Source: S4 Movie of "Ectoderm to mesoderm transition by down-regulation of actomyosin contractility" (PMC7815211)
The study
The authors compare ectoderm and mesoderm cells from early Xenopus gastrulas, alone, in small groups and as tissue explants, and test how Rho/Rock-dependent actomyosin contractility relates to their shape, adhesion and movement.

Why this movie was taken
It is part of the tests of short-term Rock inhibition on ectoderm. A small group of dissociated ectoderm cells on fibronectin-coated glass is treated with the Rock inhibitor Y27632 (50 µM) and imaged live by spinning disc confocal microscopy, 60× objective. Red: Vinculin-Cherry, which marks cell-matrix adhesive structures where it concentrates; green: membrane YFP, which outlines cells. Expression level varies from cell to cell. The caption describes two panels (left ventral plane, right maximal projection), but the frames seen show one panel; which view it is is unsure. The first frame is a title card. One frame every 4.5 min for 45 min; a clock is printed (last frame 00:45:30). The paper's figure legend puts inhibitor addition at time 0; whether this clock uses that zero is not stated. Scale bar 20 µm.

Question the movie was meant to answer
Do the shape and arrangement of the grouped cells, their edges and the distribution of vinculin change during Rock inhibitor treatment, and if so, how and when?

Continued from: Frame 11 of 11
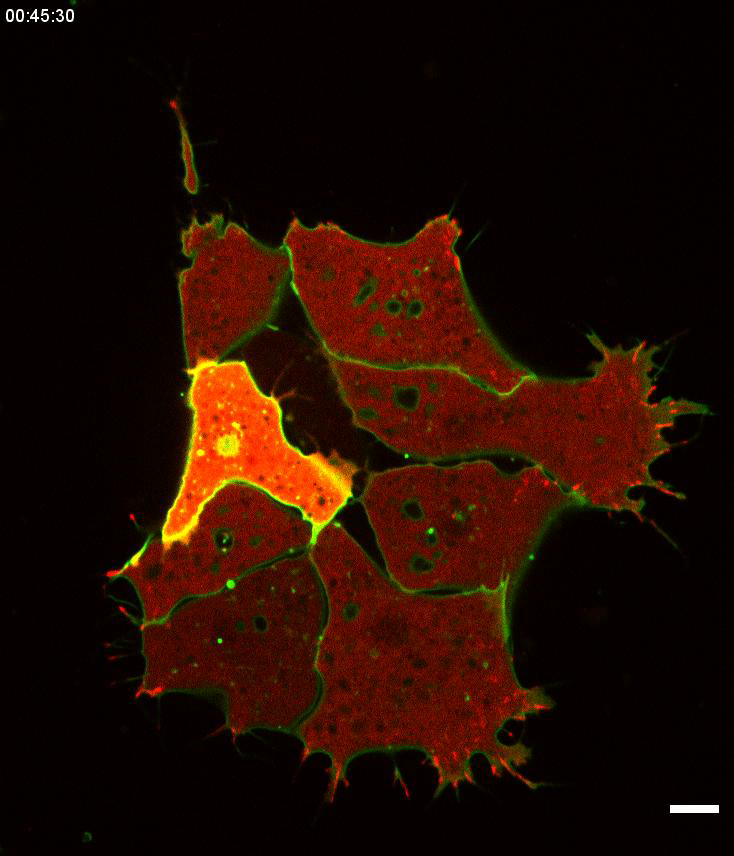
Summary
Early gastrula ectoderm cells hold one another through cadherin contacts and grip fibronectin through integrins, while cortical actomyosin normally limits how far they flatten. Under Y27632, eight cells began as a compact group (5:00), with vinculin mainly at free edges. One outer cell soon elongated along fibronectin, advancing past a vinculin streak that outlasted its fine contacts (9:30–23:00). A small gap beside the central cell (23:00) became a tear near the glass by 27:30, as that neighbour started a forked arm outward. From 32:00, protrusion spread round the group. By 36:30 nearly every outer cell bore spikes or branched lamellae tipped with vinculin, and the lower cells flattened strongly from 41:00. The area enclosed by the group rose only about 13% by 23:00 but nearly doubled by 41:00. Neighbours exchanged contacts, and clefts opened and sometimes resealed. The leader's arm lost ground at 41:00 and collapsed by 45:30, leaving a fragment behind. Lower cortical tension could explain both the spreading and the looser internal contacts, but residual contractility or elastic recoil probably drove the arm's collapse.

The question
Yes: shape, arrangement, edges and vinculin all change, and unevenly. One cell leads early (frames 3–6), and spreading becomes general after about 30 min (frames 8–11). Rounded lower cells flatten, and smooth edges become concave between spiked anchors. The group stays connected at its rim while its interior opens near the glass and neighbours exchange (frames 7–11). Vinculin shifts from marginal bands and streaks (frame 4) towards many small spots on thin protrusions (frames 9 and 11), without general loss.

The movie answers only partly. It shows no untreated baseline, has an uncertain time zero and follows one group. The paper's companion movies support a role for Rock: an untreated single ectoderm cell (S1) stays compact and forms rounded lobes for 45 min, whereas a treated one (S3) triples its area by 11 min on its clock, and a treated explant (S8) spreads by 2 h while the control (S7) does not. None is a matched untreated group, so the loosening of contacts remains unassigned.

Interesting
1. *Neighbour exchange.* The cell between the leader and the loosely attached cell loses the leader, and those two join (frames 6–9). Outward traction, rather than junction shortening by myosin, might drive this. The exchange is clear; the cause is uncertain. Traction force microscopy with labelled myosin, or cutting the arm by laser, would test it.

2. *A shallow hole.* Even vinculin signal fills the inner hole (frames 9–11), two to three times brighter than open glass at the same distance from the bright central cell, whereas a narrow cleft lower down is dark. A raised cell body therefore probably overlies the hole. Confidence is moderate. Z-stacks with labelled C-cadherin would show whether only basal contact is lost.

3. *Collapse of the arm.* The collapse had a forerunner: the streak lost vinculin from its rear (frames 7–10), and the front fell back to two corners (frame 10). The arm then broke, its contact with the loosely attached cell recoiled about 27 µm, and a membrane-bounded piece stayed on the old streak's track (frame 11). Loss of anchorage under stored tension fits; remaining myosin activity is plausible, since in cultured cells myosin light-chain phosphorylation falls only slightly within 30 min of Y27632 (PMC12386929, at a lower dose). The collapse is certain, true severing moderately so. Faster volumetric imaging, with blebbistatin added to the Rock inhibitor, would separate elastic recoil from remaining myosin activity.

